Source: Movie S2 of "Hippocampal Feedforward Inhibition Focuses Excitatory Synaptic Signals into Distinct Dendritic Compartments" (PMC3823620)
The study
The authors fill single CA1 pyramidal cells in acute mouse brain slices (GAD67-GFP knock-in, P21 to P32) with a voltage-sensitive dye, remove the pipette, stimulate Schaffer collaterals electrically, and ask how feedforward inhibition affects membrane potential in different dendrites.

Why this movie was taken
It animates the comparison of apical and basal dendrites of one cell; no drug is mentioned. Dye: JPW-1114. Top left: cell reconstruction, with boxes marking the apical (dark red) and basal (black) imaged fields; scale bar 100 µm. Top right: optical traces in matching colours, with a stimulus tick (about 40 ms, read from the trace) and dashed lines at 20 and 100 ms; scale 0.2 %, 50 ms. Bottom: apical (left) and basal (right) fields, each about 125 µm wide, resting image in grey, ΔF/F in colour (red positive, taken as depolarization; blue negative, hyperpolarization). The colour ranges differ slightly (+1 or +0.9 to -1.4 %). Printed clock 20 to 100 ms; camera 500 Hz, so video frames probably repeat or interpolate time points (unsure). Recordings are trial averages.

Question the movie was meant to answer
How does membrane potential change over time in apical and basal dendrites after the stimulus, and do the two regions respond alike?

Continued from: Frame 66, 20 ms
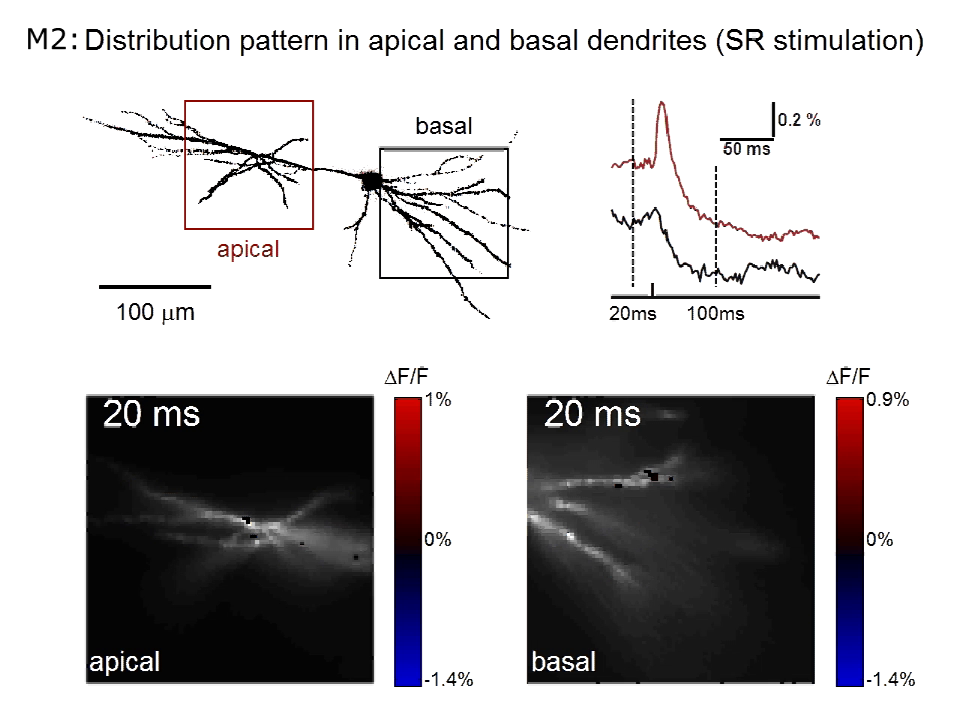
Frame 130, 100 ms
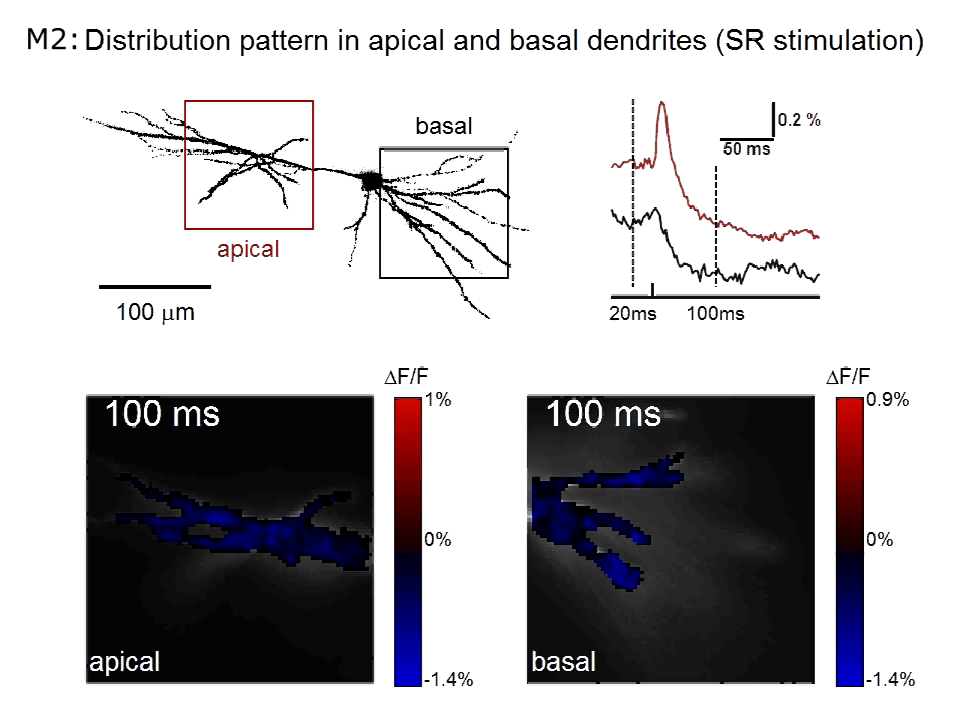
The cell is shown again in its late IPSP, 60 ms after the stimulus, with the same traces and hyperpolarization through both mapped arbors. This is the same averaged response shown again, so it adds no independent evidence.

The apical trace does allow a comparison within one region. The EPSP peaks roughly 0.35 % above baseline, and by 100 ms the IPSP lies about as far below it, then deepens further. Because chloride and potassium have only a limited driving force below rest, an EPSP of similar size was probably modest and subthreshold, fitting strong inhibition. Bleaching could enlarge the late fall, but the study's other cell falls only slightly under bicuculline, so bleaching is unlikely to explain most of it.

The map stops short of the distal basal dendrites, since even its outermost strong patch lies only about 50 to 60 µm from the soma, and it leaves out several apical obliques seen in the reconstruction. Inhibition in those parts remains unknown.

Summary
Schaffer axons excite this CA1 pyramidal cell's apical dendrites and, from other work, also recruit interneurons that inhibit the cell milliseconds later. The dye follows both effects in one cell. At 20 ms both arbors are at rest. After the stimulus near 40 ms, an EPSP depolarizes the apical branch point and the branches farther from the soma, peaks near 48 ms and is gone by 58 ms. This fast collapse suggests GABA-A conductance cutting it short, as bicuculline shows in another cell of the study. The basal arbor shows no clear EPSP; its trace starts falling about 4 ms after the stimulus and is below baseline by 48 ms. The apical dendrite turns clearly negative only from 62 ms, and at 70 ms it still lags the basal arbor. Both deepen to 86 ms, and by 100 ms hyperpolarization is continuous through both mapped arbors, though uneven in strength. The traces stay below baseline to about 200 ms, probably mainly through GABA-A current with perhaps some GABA-B current. The remaining frames hold or replay this same averaged response.

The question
The movie answers the timing question clearly for this cell: the arbors respond differently first, then share a long hyperpolarization. At 52 ms, apical branches are still depolarized while the basal arbor is weakly hyperpolarized. At 62 and 70 ms the apical IPSP lags the basal one, and at 100 ms both are hyperpolarized by about 0.3 %. It answers only partly whether the regions truly respond alike. ΔF/F is uncalibrated, the colour ranges differ, and the map covers only part of each arbor. A small basal EPSP could be hidden, since the basal trace was already rising before the stimulus and the first basal signals, lying on opposite edges of the branches, probably include slight movement. The bicuculline recording was made in apical dendrites of another cell, so receptors in this basal arbor, the interneurons, and any direct stimulation of their axons remain untested.

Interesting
A patch at the outer end of one mapped basal branch, about 50 to 60 µm from the soma, hyperpolarizes by 54 ms and is among the strongest signals at 100 ms. It could mark local dendritic inhibition, or uneven dye or light. Confidence is low. Comparing it with a somatic hyperpolarizing step would calibrate dye sensitivity, and local gabazine would test for synapses there.

The EPSP never strongly depolarizes the trunk toward the soma or the basal branches. Inhibition might confine excitation to the apical branches. In the study's other cell the EPSP is confined in the same way, and under bicuculline depolarization extends onto the soma-side trunk and its side branches. Confidence is moderate for the pattern and for the cause in that cell, and lower for this one, because its trunk is blurred. Imaging this cell's trunk in focus with gabazine while recording at the soma would test this.

The basal trace recovers slightly between about 125 and 180 ms while the apical trace is at its lowest. GABA-A current may fade sooner in the basal arbor, or GABA-B current may add more in the apical one; from other work, GABA-B conductance in CA1 cells is low in basal dendrites and high in distal apical ones (PMC4369648). Confidence is low, as the change is small beside the trace's fluctuations. Unstimulated trials would measure drift and bleaching, and a GABA-B blocker such as CGP55845 would test the slow component.

